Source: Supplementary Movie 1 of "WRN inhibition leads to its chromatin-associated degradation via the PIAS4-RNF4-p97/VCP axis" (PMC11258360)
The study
The authors use single-molecule tracking in living human cancer cells, together with a small-molecule inhibitor of the WRN helicase (HRO761, called WRNi), to study how WRN behaves in the nucleus.

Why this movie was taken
It shows raw single-molecule recordings, from which diffusion coefficients are calculated. The cells are HCT-116, a line with high microsatellite instability, with a HaloTag fused to endogenous WRN. A very low dose of the dye JF549 labels a sparse subset of WRN molecules (most likely the white spots); Hoechst marks DNA in nuclei (most likely the blue). Left panel: DMSO, the solvent control. Right panel: WRNi; the dose and time are not given for this movie, but related experiments used 10 µM and, by default, 4 h. The methods give 100 images per second, with one Hoechst image taken after each series, so the blue may be a still image; no clock is printed and playback speed is not stated. Scale bar 10 µm.

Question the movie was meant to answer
How do individual labelled WRN molecules behave in living cells with and without the inhibitor?

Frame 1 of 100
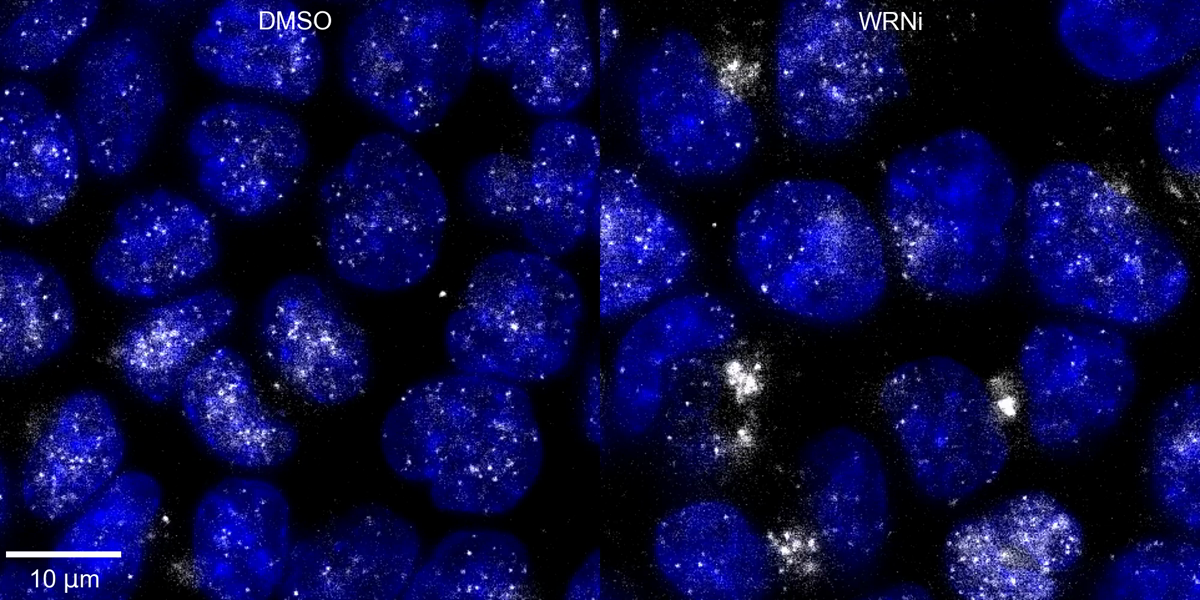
Each nucleus holds the cell's WRN, a RecQ-family helicase and exonuclease that unwinds difficult DNA structures during replication and repair. HCT-116 cells lack effective mismatch repair, and other work shows that such cells depend on WRN to resolve expanded TA repeats that can fold into structures that stall replication forks. WRN should therefore alternate between diffusing through the nucleoplasm and binding chromatin. HRO761 is known to hold the helicase in an inactive conformation, and the recording asks whether this changes how long or how tightly molecules stay on chromatin.

At the start, labelled WRN is mostly nuclear in both conditions, as discrete puncta scattered across Hoechst-stained DNA. Compact puncta are probably molecules that moved little during the exposure, while the surrounding haze may come from fast or out-of-focus molecules, so one frame cannot separate bound from mobile WRN. Signal density varies between neighbouring nuclei, perhaps through differences in WRN level or labelling, so spot counts alone say little about the drug. In the inhibitor-treated field, several bright clusters lie beside nuclei, outside the DNA; they could be dye held in lysosomes, autofluorescence or mislocalised WRN, and should not be read as chromatin binding. The nuclei look intact, with no obvious fragmentation.

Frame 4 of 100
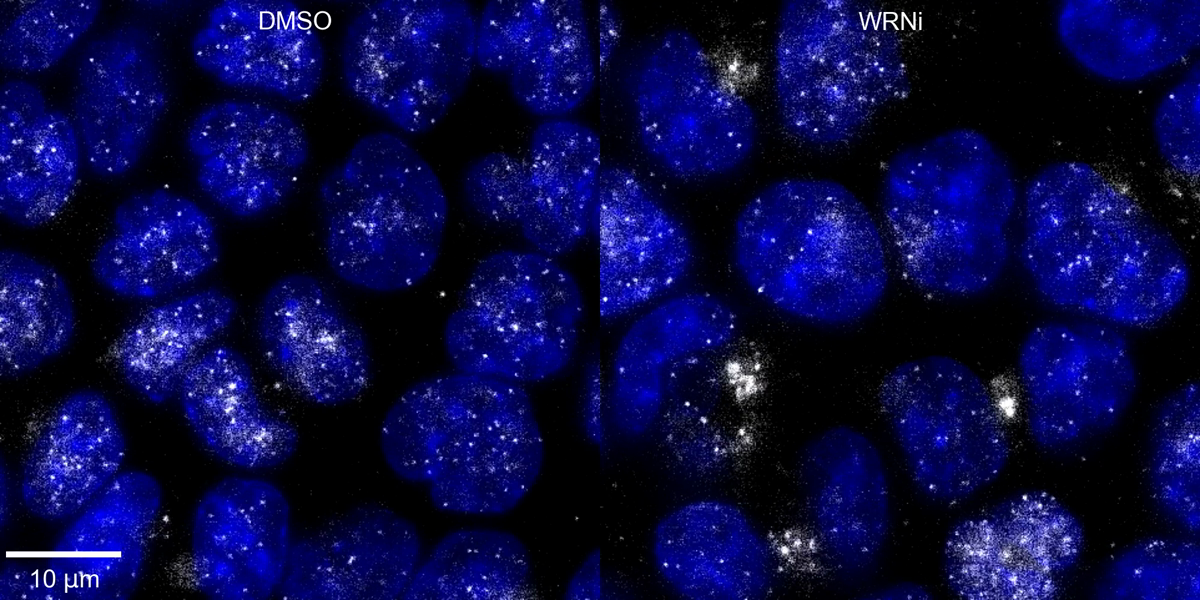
WRN is behaving as a mixed population, with some molecules held nearly in place while others redistribute through the nucleoplasm. In one inhibitor-treated nucleus, several puncta keep essentially the same positions, as expected for chromatin-bound molecules, while fainter spots around them appear, vanish or shift. DMSO nuclei also show rapid turnover of puncta. If every acquired image is shown, about 30 ms has passed. A freely diffusing protein of this size would typically move several tenths of a micrometre in that time, whereas chromatin-bound WRN would barely move.

A vanished punctum need not mean unbinding, since WRN may leave focus or its dye may blink or bleach. This interval is too short to measure residence time or to establish a drug difference. The clusters beside treated nuclei hold their overall shape, so their contents are confined rather than freely diffusing, which fits vesicles or aggregates without identifying them.

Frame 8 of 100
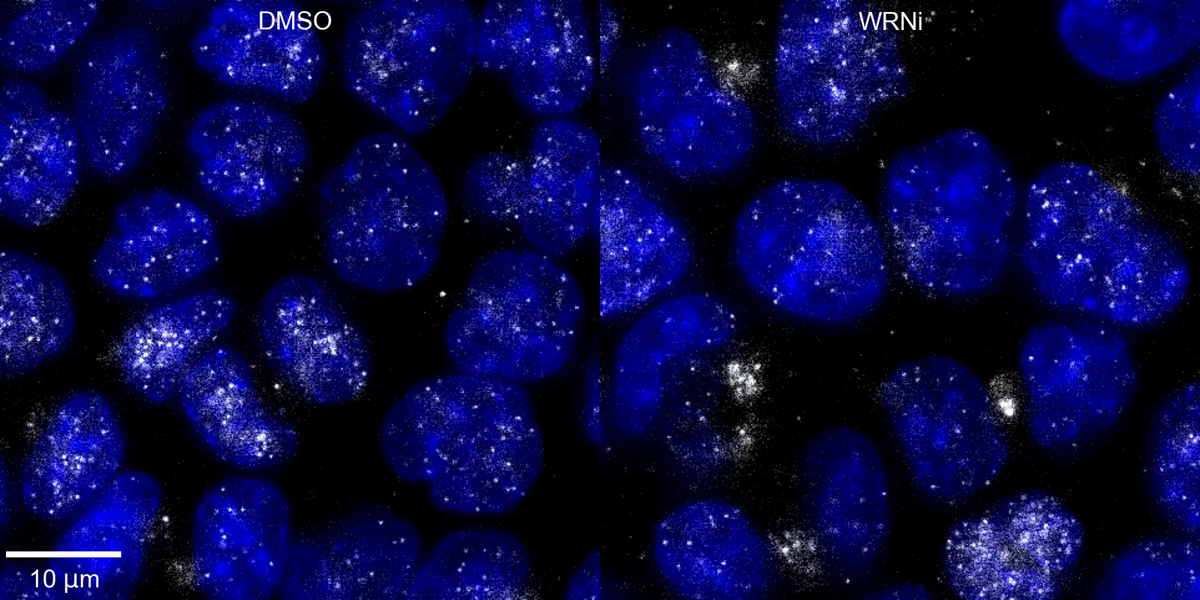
WRN molecules keep exchanging quickly while their regional distribution holds steady. In several DMSO nuclei, individual puncta appear, shift or vanish from one image to the next, yet the densest WRN signal stays in the same interior patches. Mobile molecules may redistribute without evening out across the nucleus because they bind briefly and repeatedly or are retained in a compartment. Nucleoli are one candidate: other work finds WRN in nucleoli of most unstressed HCT-116 cells (PMC7801386) and, in HeLa cells, moving into the nucleoplasm after DNA damage (PMC6624289). Hoechst gives that little support here, because the densest patches do not sit preferentially over DNA-poor zones, and out-of-focus signal from thicker parts of the nucleus could contribute.

In inhibitor-treated nuclei, some puncta again reappear near the same sites among others that change, as before. A few spots outside DMSO nuclei also stay put, so immobility alone does not prove chromatin binding. The clusters beside treated nuclei have lost roughly a fifth of their signal in about 40 ms without spreading, which fits bleaching in place. This is still too short to judge a drug effect on residence.

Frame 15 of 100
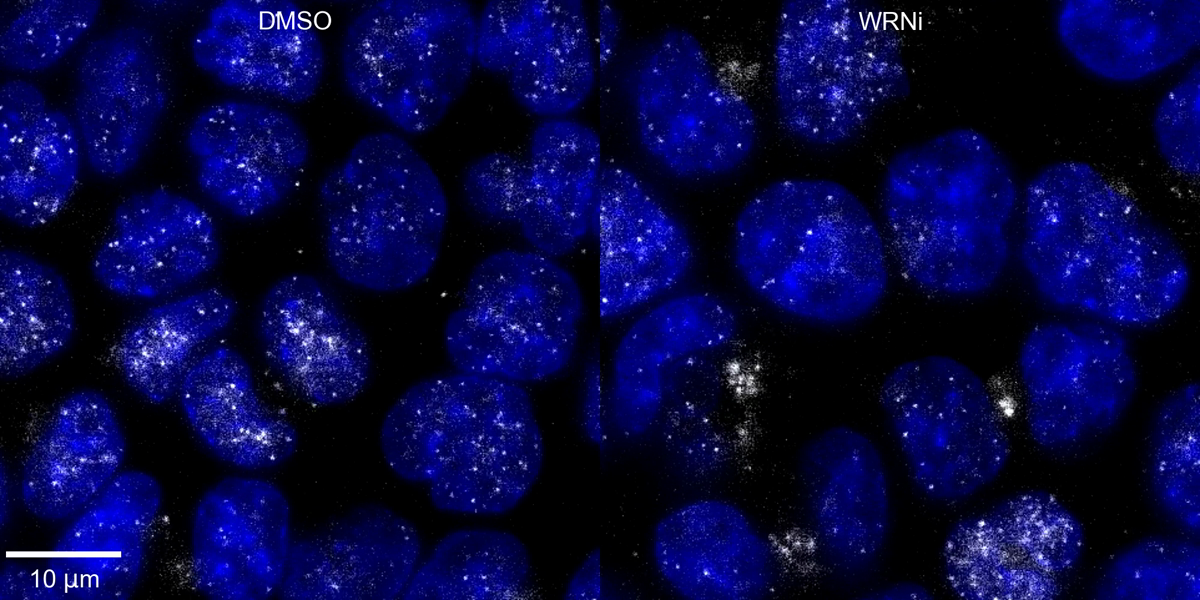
WRN remains in fast local exchange. In the crowded DMSO nuclei, individual puncta brighten, vanish and are replaced between successive images, while the dense interior patches persist, including the one in the narrow lobe of the bean-shaped nucleus. Their survival through this turnover fits repeated short binding or retention in a compartment, though out-of-focus molecules could contribute.

In the most heavily labelled inhibitor-treated nucleus, a Hoechst-poor zone near the centre has fewer puncta than the surrounding chromatin but about as much diffuse signal. It is a sharp wedge that narrows toward the nuclear margin, so it may be a cleft between lobes rather than a nucleolus. Its haze could then be out-of-focus or cytoplasmic, and it says little about where inhibited WRN binds.

The fluorescent signal is also declining everywhere: the clusters beside treated nuclei, a stationary spot between DMSO nuclei and the crowded nuclei themselves all weaken in place. JF549 bleaching most simply explains this, so puncta lifetimes would underestimate true binding times. About 70 ms after the previous view, no drug difference is clear.

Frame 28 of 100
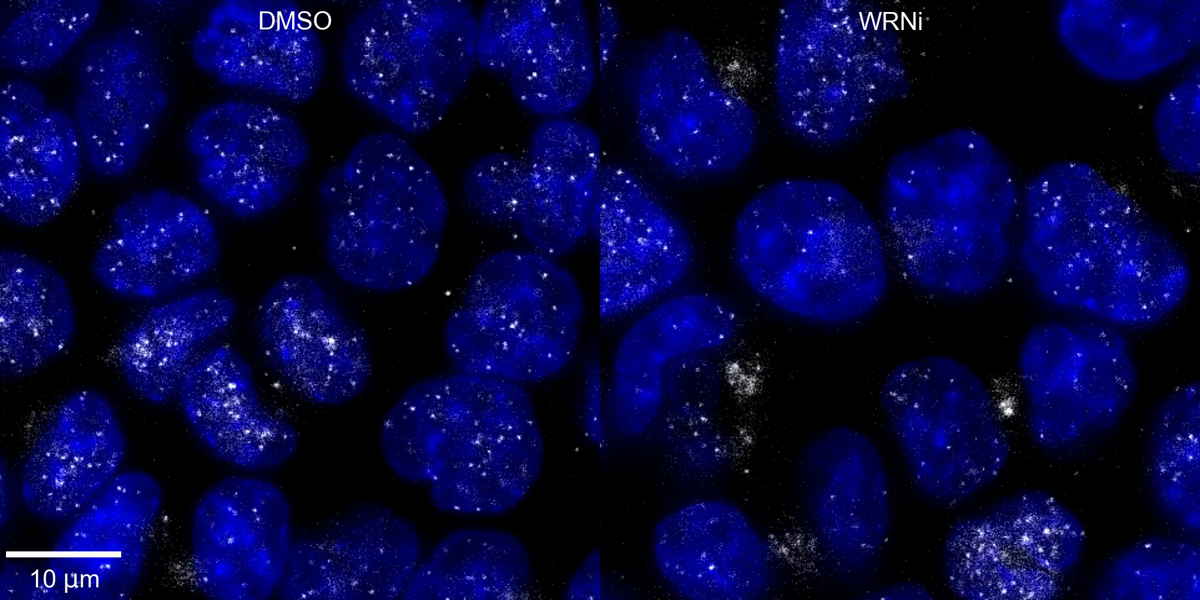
WRN keeps exchanging locally, but fewer fluorescent molecules now report it. The dense patches in the crowded DMSO nuclei thin while staying in place, and the one in the narrow lobe of the bean-shaped nucleus has lost about a third of its signal. The heavily labelled inhibitor-treated nucleus also loses puncta, and the clusters outside treated nuclei dim. On average DMSO nuclei keep about 55% of their starting signal and treated nuclei about 43%. Decline in both conditions, and outside the DNA, points to JF549 bleaching rather than WRN leaving chromatin.

In the broad part of the bean-shaped nucleus, one bright spot stays at the same site throughout, within about 0.2 µm. This is expected for a chromatin-bound or otherwise anchored complex, but its brightness varies between images, so it may hold several labelled molecules rather than one. A spot just outside that nucleus fluctuates in place and is bright again now, so blinking or focus changes can mimic departure and return.

At about 270 ms from the start, if every image is shown, drug-dependent retention remains unproven by eye.

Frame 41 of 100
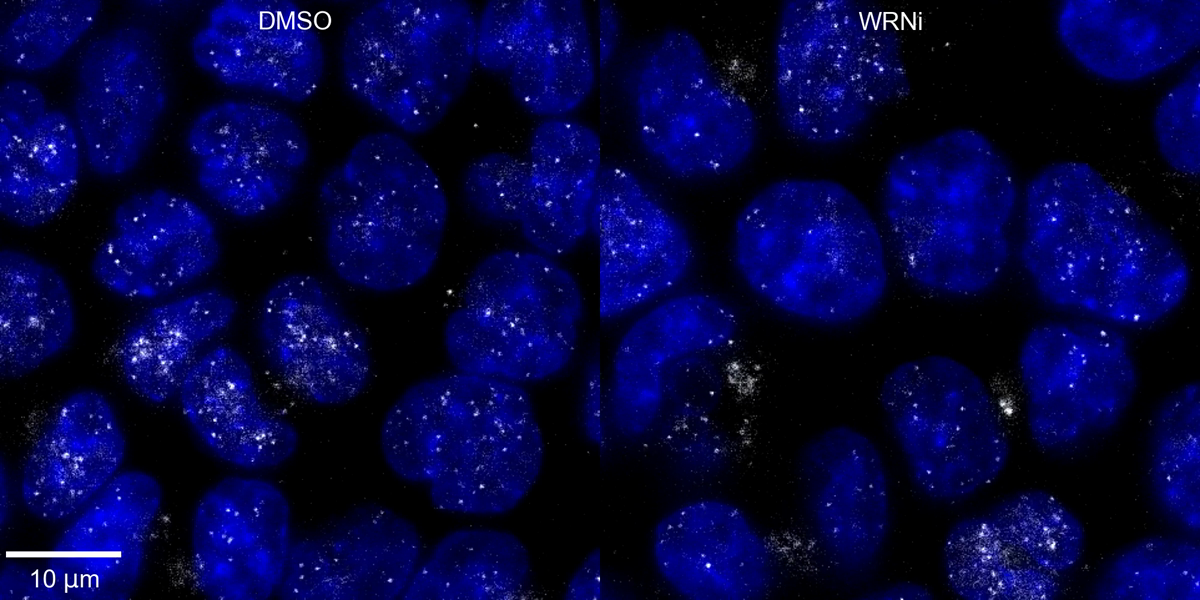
Nuclear regions in DMSO cells keep concentrating WRN while the molecules that mark them change. In the crowded nuclei, dense interior patches hold their places as individual puncta brighten and disappear. The patch in the nucleus at the field's edge gains bright puncta partway through, then weakens. The narrow lobe of the bean-shaped nucleus dips, brightens and thins again, ending roughly a quarter dimmer. Random swings of a few labelled molecules therefore ride on a steady bleaching decline. Over about 130 ms at the acquisition rate, free WRN would probably travel a micrometre or so, so persistent patches favour repeated capture or confinement, though out-of-focus molecules may contribute.

Some treated nuclei, including the round one, also show local haze with few sharp puncta. In the round nucleus this haze is almost featureless and has faded to about a fifth of its start, much faster than the signal in DMSO nuclei and much like the clusters outside the DNA. It may therefore come from extranuclear material above or below the nucleus rather than from WRN retained inside it, so it does not show regional enrichment under inhibitor.

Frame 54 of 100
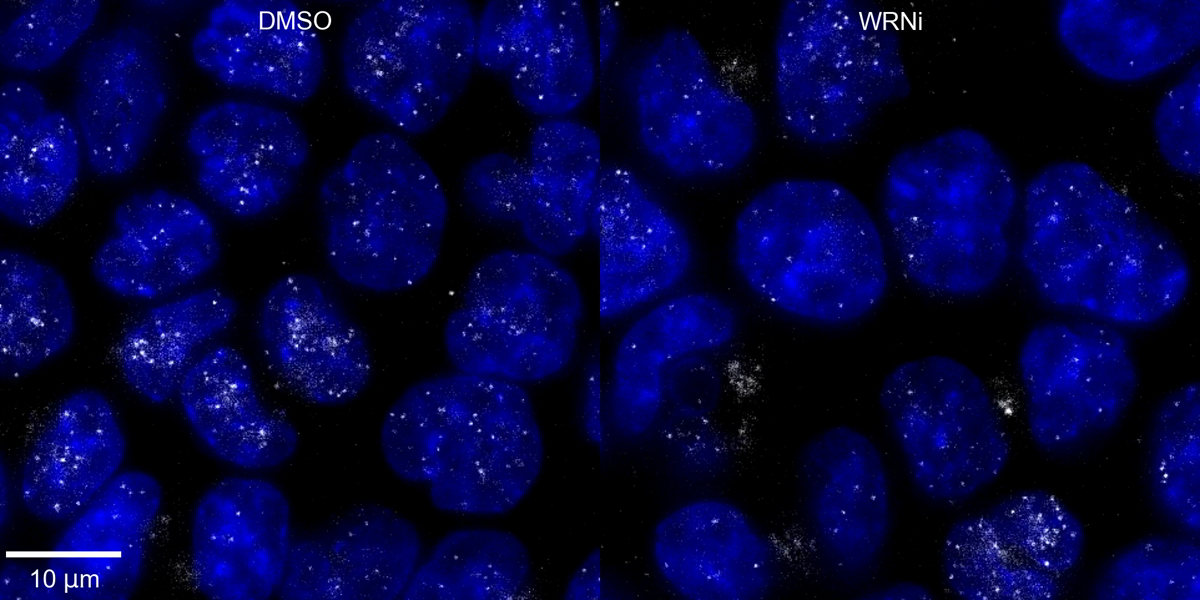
WRN signal in the dense nuclear patches rises and falls separately in each DMSO nucleus, as expected if small numbers of labelled molecules come and go. In two touching nuclei the swings run opposite ways: the bean-shaped nucleus gains puncta in its broad part as its neighbour's patch thins, then they reverse. Later, the spot at the bean's long-lived site brightens and weakens again. Because the swings are not shared, a field-wide change in focus or illumination is unlikely to cause them, but each lasts only an image or two, and binding, blinking and local out-of-plane movement cannot be told apart. Beneath them the total signal keeps falling in both conditions, as bleaching would produce. The patches keep their places, which still favours repeated capture.

In the heavily labelled treated nucleus, puncta also turn over, and most lie around the Hoechst-poor wedge, whose haze remains about as strong as that of the surrounding nucleus. Exchange is visible in both conditions, so inhibitor has not frozen all WRN, but any shift in the bound fraction needs tracking.

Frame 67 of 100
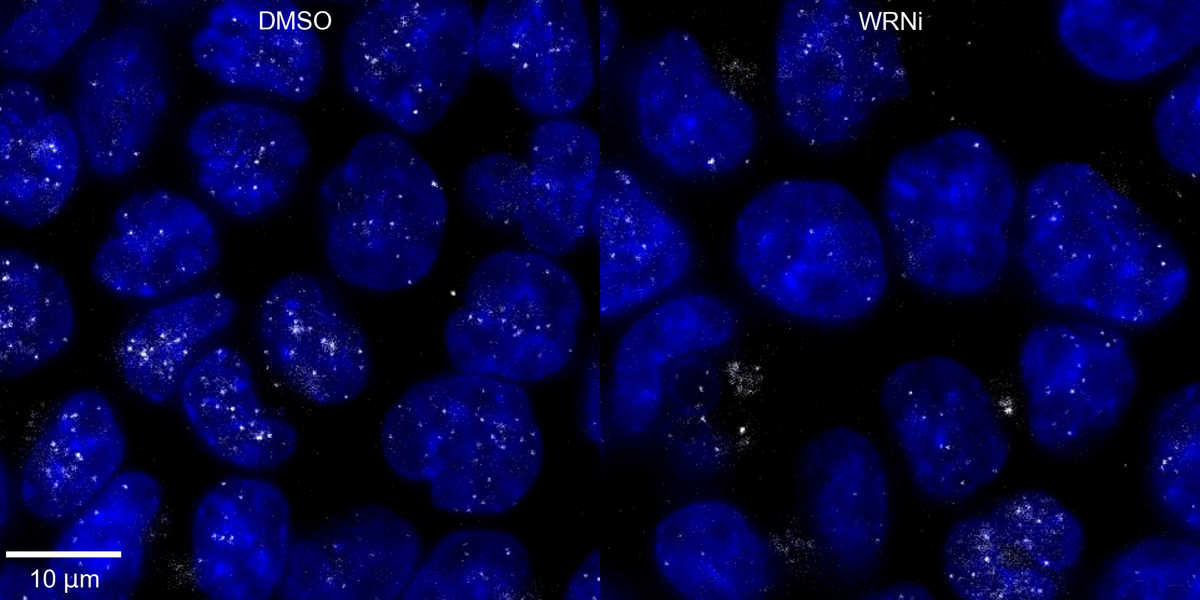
WRN continues to occupy the narrow lobe of the bean-shaped DMSO nucleus. The lobe holds bright puncta through several successive images, roughly 70 ms at the acquisition rate, then dims and brightens again in the same small region. Freely diffusing WRN would probably have left, so this fits transient binding followed by rebinding or a new arrival, although blinking molecules could look the same. The touching nucleus also thins to haze and regains puncta inside its usual patch, which keeps favouring local retention. At its pointed end, a punctum flickers on and off at one fixed site.

The heavily labelled treated nucleus loses about a fifth of its WRN signal, leaving fewer bright puncta among fine, scattered spots. One punctum at the margin of the Hoechst-poor wedge nevertheless stays in place throughout, about 130 ms, as expected for a stably bound molecule or complex.

The decline has continued: DMSO nuclei hold roughly 30% of their starting signal and treated nuclei under 20%. The DMSO patches remain visible because they began brightest, and bleaching explains the loss better than a shift to mobile WRN. Neither condition shows a sustained change in retention that could be separated from it.

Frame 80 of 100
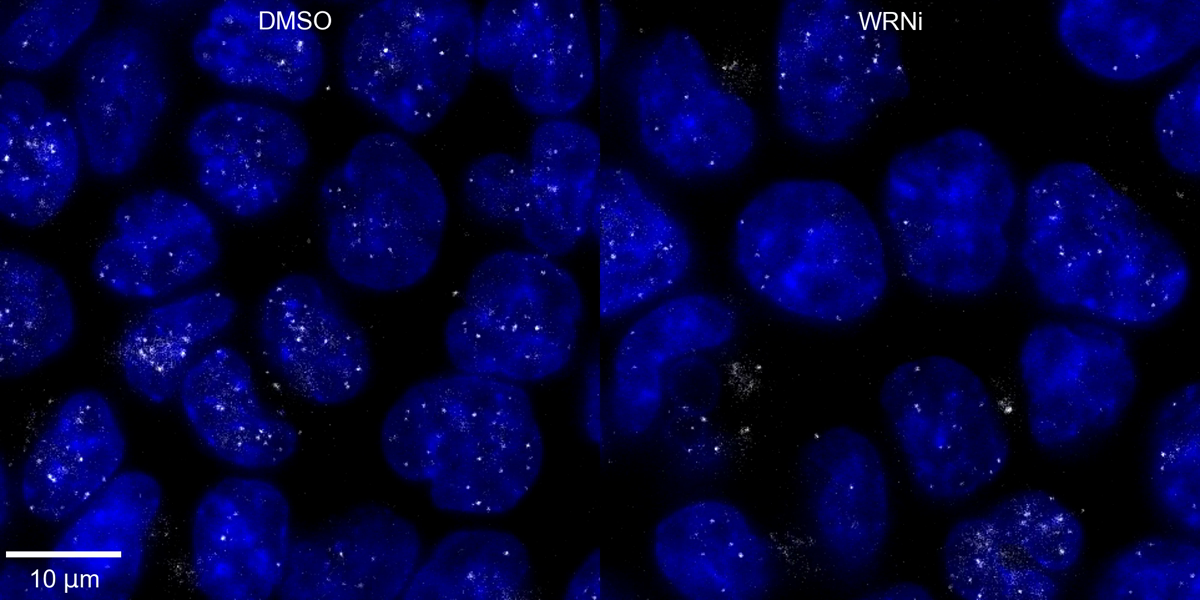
WRN occupancy of the narrow lobe in the bean-shaped DMSO nucleus becomes sparse and then briefly recovers. The lobe keeps puncta for about 30-40 ms at the acquisition rate, thins to a few scattered spots, and fills with several puncta again just before the end of this interval. The site has therefore not been vacated for good, and unbinding, defocus, blinking and new arrivals remain possible causes. In the touching nucleus, the punctum at the pointed end switches on and off repeatedly at the same site, often between successive images. A blinking label on one anchored WRN molecule, or small movements through focus, explains this at least as well as repeated binding.

That nucleus's dense patch ends as haze with a few bright puncta, and some haze extends past the Hoechst edge. Part of it may therefore be out-of-focus or extranuclear signal, which weakens the reading of this patch as purely nuclear retention.

In the heavily labelled treated nucleus, bright puncta come and go between images while the total WRN signal drops by about a quarter. This again fits bleaching beneath molecular flicker, and no drug difference is evident by eye.

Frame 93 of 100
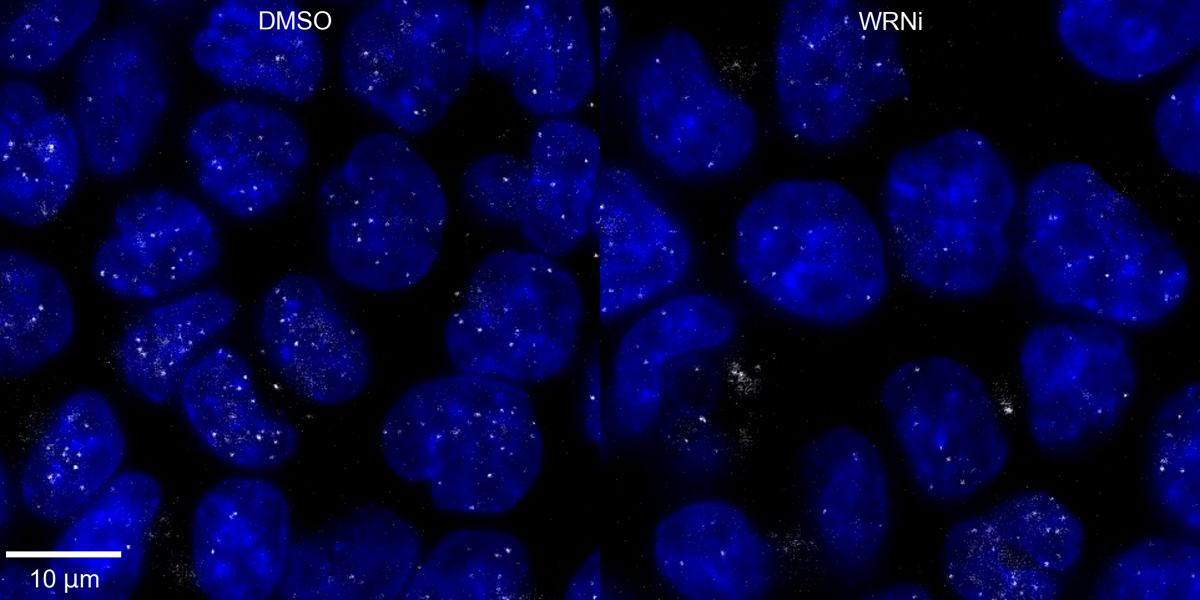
WRN still visits the narrow lobe of the bean-shaped DMSO nucleus, with fewer labelled molecules than before. Puncta gather there into a brighter group for an image or two, then spread into fewer spots within roughly 100 ms at the acquisition rate. The touching nucleus goes from a crowded patch to sparser haze with a few puncta in the same place, losing more than a third of its signal. The two nuclei show no consistent opposite pattern here. Random flicker of small numbers of molecules, superimposed on bleaching, is enough to explain both.

In the heavily labelled treated nucleus, WRN signal also drops by about a third, leaving scattered spots over thin haze. The similar loss in the touching DMSO nucleus means it is not evidence of release from chromatin.

The clusters outside the treated nuclei flicker around a low level, about a tenth of their starting brightness, without a lasting recovery. Their steady fading across the recording supports bleaching in place. Fast exchange continues in both conditions, and a drug effect on mobility is still not visible by eye.

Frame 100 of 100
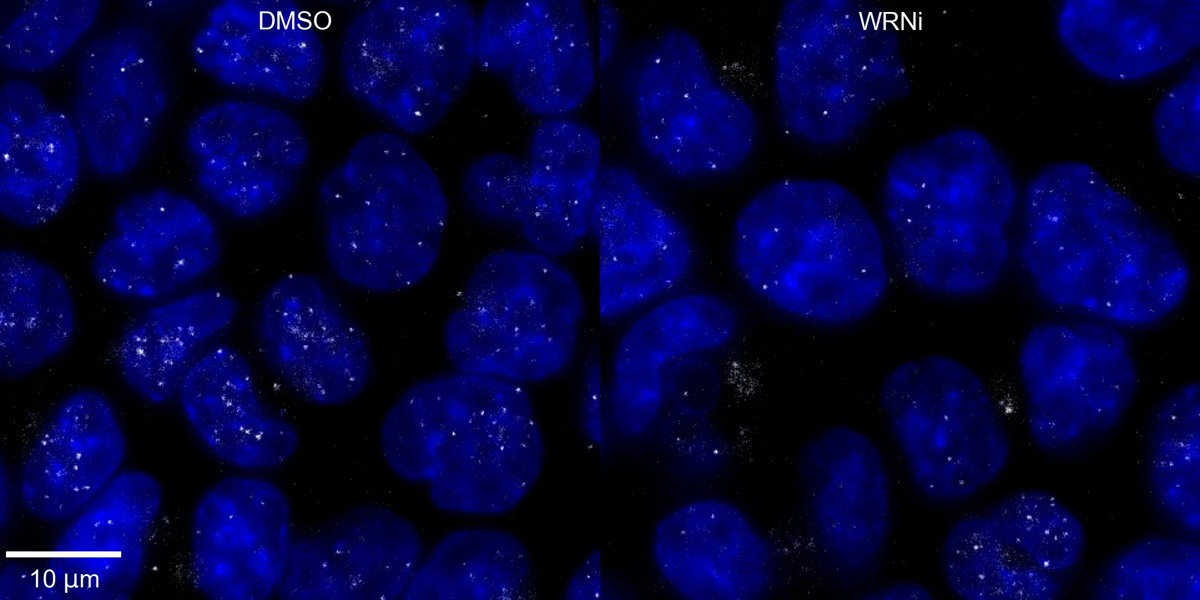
WRN ends the recording still in fast local exchange, but reported by far fewer fluorescent molecules than at the start. In the touching DMSO nucleus, the patch thins to haze and regains bright puncta in the same place within about 50 ms at the acquisition rate. The bean-shaped nucleus briefly fills its narrow lobe with puncta, loses most and regains some. These swings are no larger than the flicker between successive images, and movement through focus or blinking could explain many of them. Weak enrichment still lies where the dense patches were, which favours local retention, with out-of-focus signal still possible.

The heavily labelled treated nucleus also alternates between puncta and thin haze.

Over roughly one second, signal has fallen to about 18% of its start in DMSO nuclei and 9% in treated nuclei. Bleaching best explains a smooth loss that also affects the extranuclear clusters. The faster treated decline is not by itself a drug effect, because illumination may differ between fields and some treated haze fades like the clusters. A drug-induced shift towards slow, chromatin-bound WRN would have to emerge from diffusion coefficients measured over many tracks.

